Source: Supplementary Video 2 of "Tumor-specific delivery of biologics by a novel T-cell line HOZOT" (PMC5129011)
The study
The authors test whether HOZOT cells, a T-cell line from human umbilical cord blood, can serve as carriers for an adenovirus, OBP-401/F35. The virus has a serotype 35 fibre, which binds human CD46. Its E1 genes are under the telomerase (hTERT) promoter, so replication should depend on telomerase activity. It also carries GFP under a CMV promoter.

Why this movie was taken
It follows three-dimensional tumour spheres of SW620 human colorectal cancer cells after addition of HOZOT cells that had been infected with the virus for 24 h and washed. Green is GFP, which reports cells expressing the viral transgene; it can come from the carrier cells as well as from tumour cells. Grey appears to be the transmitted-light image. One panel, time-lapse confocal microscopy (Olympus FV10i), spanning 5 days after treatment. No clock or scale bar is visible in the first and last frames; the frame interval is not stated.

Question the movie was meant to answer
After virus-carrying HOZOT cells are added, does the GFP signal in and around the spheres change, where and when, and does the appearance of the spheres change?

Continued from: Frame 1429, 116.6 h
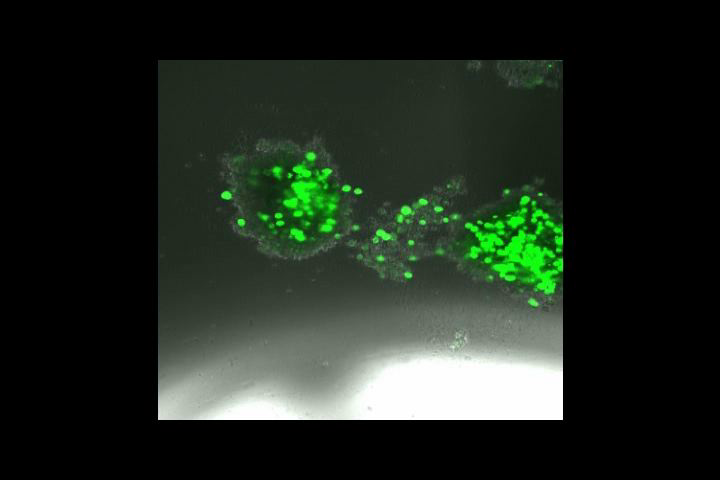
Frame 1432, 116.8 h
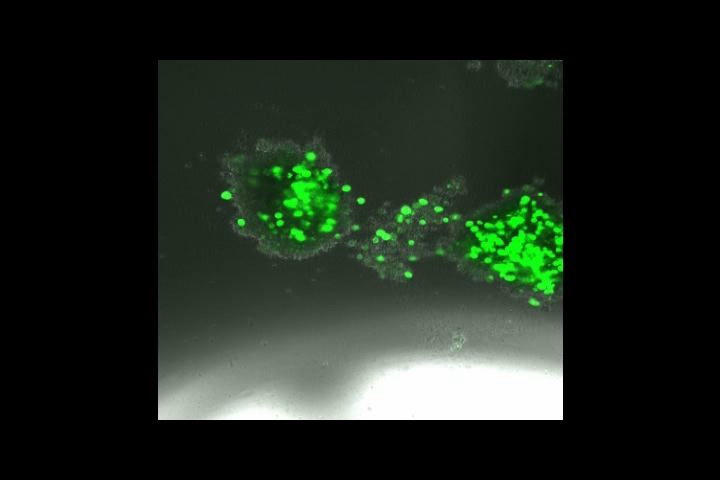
One GFP-positive cell outside the lone colony is at most weakly attached, while the rest of the system barely changes over this quarter hour. Of the two cells beyond the fringe, the outer one moves about one cell diameter toward the bridge and keeps its rounded shape and bright GFP. The inner one stays against the fringe, so the colony is not moving as a whole. The outer cell therefore has little grip on dish or tissue but has kept its membrane intact. It came into view only about half an hour before, so passive drift before settling is the simplest explanation. This fits shedding through failing junctions, but does not show where the cell came from, or whether it is tumour or carrier.

Both colonies keep their separated GFP-positive cells, and nearly all bridge cells hold their places and signal, so death continues over hours. The clump below shifts and changes texture slightly, with still only weak, granular GFP, as expected of loosely attached remains. The lone colony's GFP-poor side still gains no clear new infection.

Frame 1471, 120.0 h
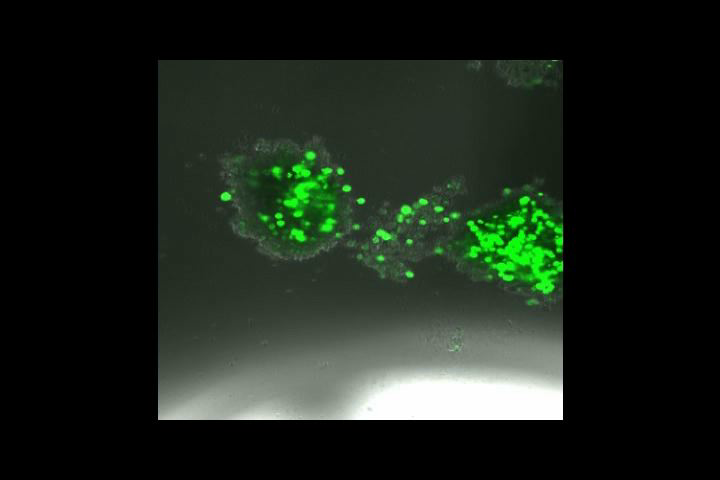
Infected cells are still being lost at the five-day endpoint, by two apparently different routes. The GFP-positive cell below the paired colony's lower edge fades steadily through this interval to about half its signal and a diffuse patch while nearby cells stay bright, and a weak bridge cell also fades out. This fits membrane leakage late in infection, though single-cell defocus is possible. By contrast, a bright cell on the lone colony's outer rim vanishes within a quarter hour, just after 119.2 h, and another appears suddenly at the very end on the rim facing the bridge. Such switches suggest detachment or movement into focus, not lysis or new GFP synthesis.

The two cells outside the lone colony now stay put, so the outer one has probably settled or been caught.

GFP rose from the colony edges, then adhesion and cohesion failed and positive cells dwindled, leaving about a third less GFP-positive area than at its peak. That fits viral cytopathic effect, but without controls HOZOT cytotoxicity or culture stress could contribute. Many cells still retain GFP, so killing is incomplete.

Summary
HOZOT carriers probably delivered adenovirus to SW620 tumour cells, whose CMV-driven GFP then reported transgene expression, not replication itself. At 0 h the spheres were compact and had no distinct GFP. They attached and sent out cell sheets by 6 h, when the first GFP appeared at the sheet margins while loose cells stayed almost all negative. GFP nearly ringed the colonies by about 17 h, many positive cells being broad and built into the sheet edge. The sheets met by about 20 h; bridge cells rounded up from about 23 h, the sheets retracted from about 27 h, and the bridge between colonies broke by 34 h, leaving rounded, GFP-positive cells. Both colonies balled up, with dense GFP-positive masses by 63 h; GFP-positive area had changed little since about 43 h, so crowding and infolding can explain most of this. Single infected cells swelled or paled from about 48 h, and bridge cells had lost about a quarter of their GFP-positive area between 64 and 77 h. The paired colony loosened from about 70 h, and by 120 h both held scattered positive cells inside GFP-poor fringes. Late adenoviral lysis fits this, but the cause of death is unproven.

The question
Partly answered. GFP clearly changes: absent at 0 h, it starts at the sheet edges from about 6 h, lines the margins at 37.0 h, fills much of both colonies at 63.4 h, fragments from about 70 h, and by 120.0 h covers about a third less area than at its peak. Sphere appearance also changes, from compact, to spread, to retracted and rounded, to loosened. The movie does not show how virus passed from carrier to tumour cell, whether it replicated or spread between cells, or what killed the cells. There are no uninfected-carrier, virus-only or untreated controls and no carrier label. In the study's companion 48 h movie GFP also builds up around the sphere's rim, but a few loose cells are positive from the start, so carriers may contribute some signal. Many cells keep GFP at 120 h, and changing focus and transmitted light limit counts.

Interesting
1. Adhesion fails long before GFP is lost. Bridge cells round up from about 23 h, yet at 120 h roughly two-fifths of their 40 h GFP-positive area remains. Infection may weaken adhesion well before membrane rupture. The order is fairly certain, its viral cause less so. Test: track single cells with a membrane-permeability dye and adhesion reporters, comparing E1-deleted virus.

2. One side of the lone colony stays largely GFP-negative throughout compaction and dispersal. It may have little CD46, poor access, low oxygen, a silenced promoter or already dead cells; depth could also hide GFP. In spheroids of another tumour line, adenoviral GFP was restricted to the outer layers and linked to hypoxia (PMC13194710), but that would predict a negative core, not a negative side. The pattern is fairly certain, the reason unknown. Test: z-stacks, then CD46, hypoxia, viral DNA and viability staining of sections.

3. The sheets reverse from spreading to contraction, the colonies ball up, and the lone one later turns as one body at 74–76 h. Actomyosin tension may pull in edges whose attachments have weakened, perhaps changing viral access to the core. The reversal is clear, the mechanism a guess. Test: traction-force imaging and myosin inhibition, with uninfected HOZOT controls.

